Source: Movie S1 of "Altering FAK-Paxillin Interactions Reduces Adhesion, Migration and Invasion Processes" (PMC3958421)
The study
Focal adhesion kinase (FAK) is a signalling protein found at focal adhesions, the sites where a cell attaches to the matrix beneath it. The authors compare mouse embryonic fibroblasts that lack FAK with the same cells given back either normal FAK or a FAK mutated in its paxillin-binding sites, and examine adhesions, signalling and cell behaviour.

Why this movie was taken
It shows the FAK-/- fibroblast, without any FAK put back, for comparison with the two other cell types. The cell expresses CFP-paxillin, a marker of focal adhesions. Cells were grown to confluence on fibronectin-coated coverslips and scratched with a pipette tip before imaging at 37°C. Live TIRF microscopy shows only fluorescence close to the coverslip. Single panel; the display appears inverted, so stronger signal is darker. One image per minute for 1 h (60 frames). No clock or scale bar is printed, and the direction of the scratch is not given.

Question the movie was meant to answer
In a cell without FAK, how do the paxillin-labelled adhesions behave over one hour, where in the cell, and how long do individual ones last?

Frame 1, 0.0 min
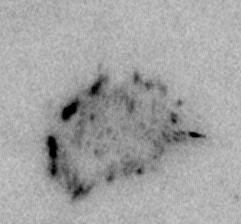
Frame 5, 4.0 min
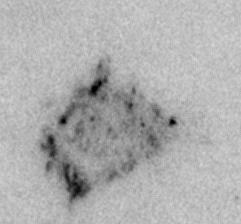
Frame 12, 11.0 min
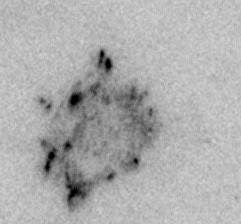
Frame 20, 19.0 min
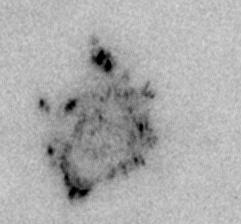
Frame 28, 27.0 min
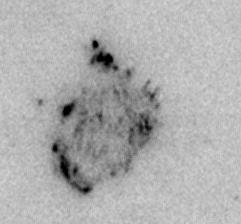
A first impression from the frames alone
Three plaques in succession drift the same way, away from the tip along one flank. Seen: the remnant of the original middle plaque moves down the flank over the first several minutes. The left-flank plaque that assembled at 6-8 min then moves steadily the same way until about 50 min, ending near where the first remnant had been. From about 45 min the left half of the tip cluster also starts down the same flank. The notes describe drift only for the second plaque. A fixed speck outside the cell stays in place, so stage drift is unlikely. Inference: this flank may act as a slow conveyor. Either adhesions slide along an edge-parallel actin bundle, or each plaque gains paxillin at its lower end and loses it at the upper end. The movement looks largely tangential rather than centripetal, so simple inward pulling does not explain it fully.

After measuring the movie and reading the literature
Adhesions slide along one side of a fibroblast
In one fibroblast, three attachment plaques in turn slide the same way along one edge, one of them for about 40 minutes, but a fourth on that edge moves the opposite way, which fits ordinary adhesion sliding under tension (not directly tested) better than a one-way conveyor; the paper's movie and figure also disagree about whether this cell has FAK.

Focal adhesions are often pictured as fixed anchors. On the upper-left flank of this one cell they travel. The plaque present at the start moves down the flank; a second assembles above it and follows nearly the same route for about 40 minutes; near the end the left part of the tip cluster starts the same way. All three claimed movers are confirmed. The second moved 25 px, with 38 of 42 steps forward, while reference dots moved under 1 px and the outside speck about 1 px over the hour. Kymographs give oblique bands, not a row of stationary spots. After frame 6, much of the first plaque's motion is loss of its upper end.

The cause is untested: only paxillin was imaged, and plaque cores are clipped, so bodily sliding cannot be separated from gain at one end and loss at the other. What can be tested is direction. The first reader argued that motion along the edge is not explained by simple pulling. But three of four structures on the flank move within about 11 degrees of their own long axis, the expected direction if each is pulled along its axis. Motion along the edge is therefore no argument against pulling.

A fourth structure, lower on the flank, moves the other way, closing the gap to the second plaque from 34.6 to 18.7 px. A one-way conveyor for the whole flank does not predict that. It is weak evidence for converging tension, though: it is one structure, 34 degrees off its axis, moving mostly in 6-8 minutes and fading at the end. Axial movement is also only a tendency among moving tracks: 9 of 17 in this movie, 4 of 6 and 17 of 29 in the others, lie within 30 degrees.

Serial sliding along a flank appears in neither of the two other movies, whose sampled edges are mostly stationary, though isolated movers exist in both. With one main cell each, this says nothing about FAK. It could not in any case: the Movie S1 cell, captioned FAK-/-, is the FAK-re-expressing row of Figure 4A, and the other two movies are also assigned differently. I cannot say which labels are right.

The paper does not report sliding (Figures 3, 4, S1, S2). The literature does: in migrating and stationary cells, inward with actin flow, and before disassembly. This is a real but ordinary case of a known behaviour. The label conflict is the more useful result.

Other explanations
1. One-way conveyor along the flank, about 12%. For: 3 of 4 structures share a direction. Against: 1 of 4 goes the other way, and B slows and stops. Not excluded for the upper flank alone.
2. Polarised paxillin treadmilling as the main mechanism, about 20%. For: leading and trailing ends advance at unequal rates in successive windows (lead 0.64/0.66/0.20, trail 1.16/0.27/0.60 px/min); A after frame 6 and the lower mover after frame 44 lose material from one side. Against: nothing decisive. Needs photoactivation or integrin imaging.
3. Shrinkage mistaken for motion. True of A after frame 6 and the last frames of the lower mover; false for B and for A in frames 1-5.
4. Stationary adhesions appearing in turn: rejected by oblique bands and small steps.
5. Stage drift: rejected.
6. Margin retraction carrying B inward: rejected, B's net movement is tangential and slightly outward.
7. Effect of lacking FAK: untestable here; labels conflict and n = 1 cell per condition.

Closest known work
Nearest: PMC6639384 (opened in part), which says focal adhesions 'show a sliding type of movement, both in migrating and in stationary cells', citing earlier work. Same: the phenomenon. Left as new: only that here several plaques in one cell slide along the same edge, one of them against the others.
PMC8007706 (opened in part): retrograde sliding of integrin adhesions in NIH-3T3 cells with actin flow, faster in a beta3 paxillin-site mutant. Differs: inward, mutant.
PMC11217342 (opened in part): contractility-driven centripetal sliding, then disassembly. Same: sliding with fading, as in A. Differs: optogenetic, centripetal.
PMC5694213 (opened in part): FAK-/- fibroblasts have large peripheral adhesions and peripheral stress fibres. Differs: no sliding in the passages read.
PMC3430618 (opened in part): longer paxillin adhesion lifetime in FAK-/- MEFs. Differs: lifetime.
PMC3136503 (opened in part): GFP-paxillin tracking; sliding named as a planned measurement.
PMC4714978 (abstract only): arcs fuse into bundles that pull on adhesions at their ends.

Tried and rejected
Stage drift. Interior flow by phase correlation gave zero shift, not validated on a known case, so not counted. Some tracks in checks jumped (A beyond frame 10, tip, left dot, tip dots); discarded and redone for the tip, left dot and tip dot in checks. The first version of this report generalised axial sliding from B alone; a check tested the other structures and weakened it. Track counts in S2/S3 are confounded by streaks, bleaching in S3 and neighbour cells. Intensity gain and loss inside plaques not used because of clipping.

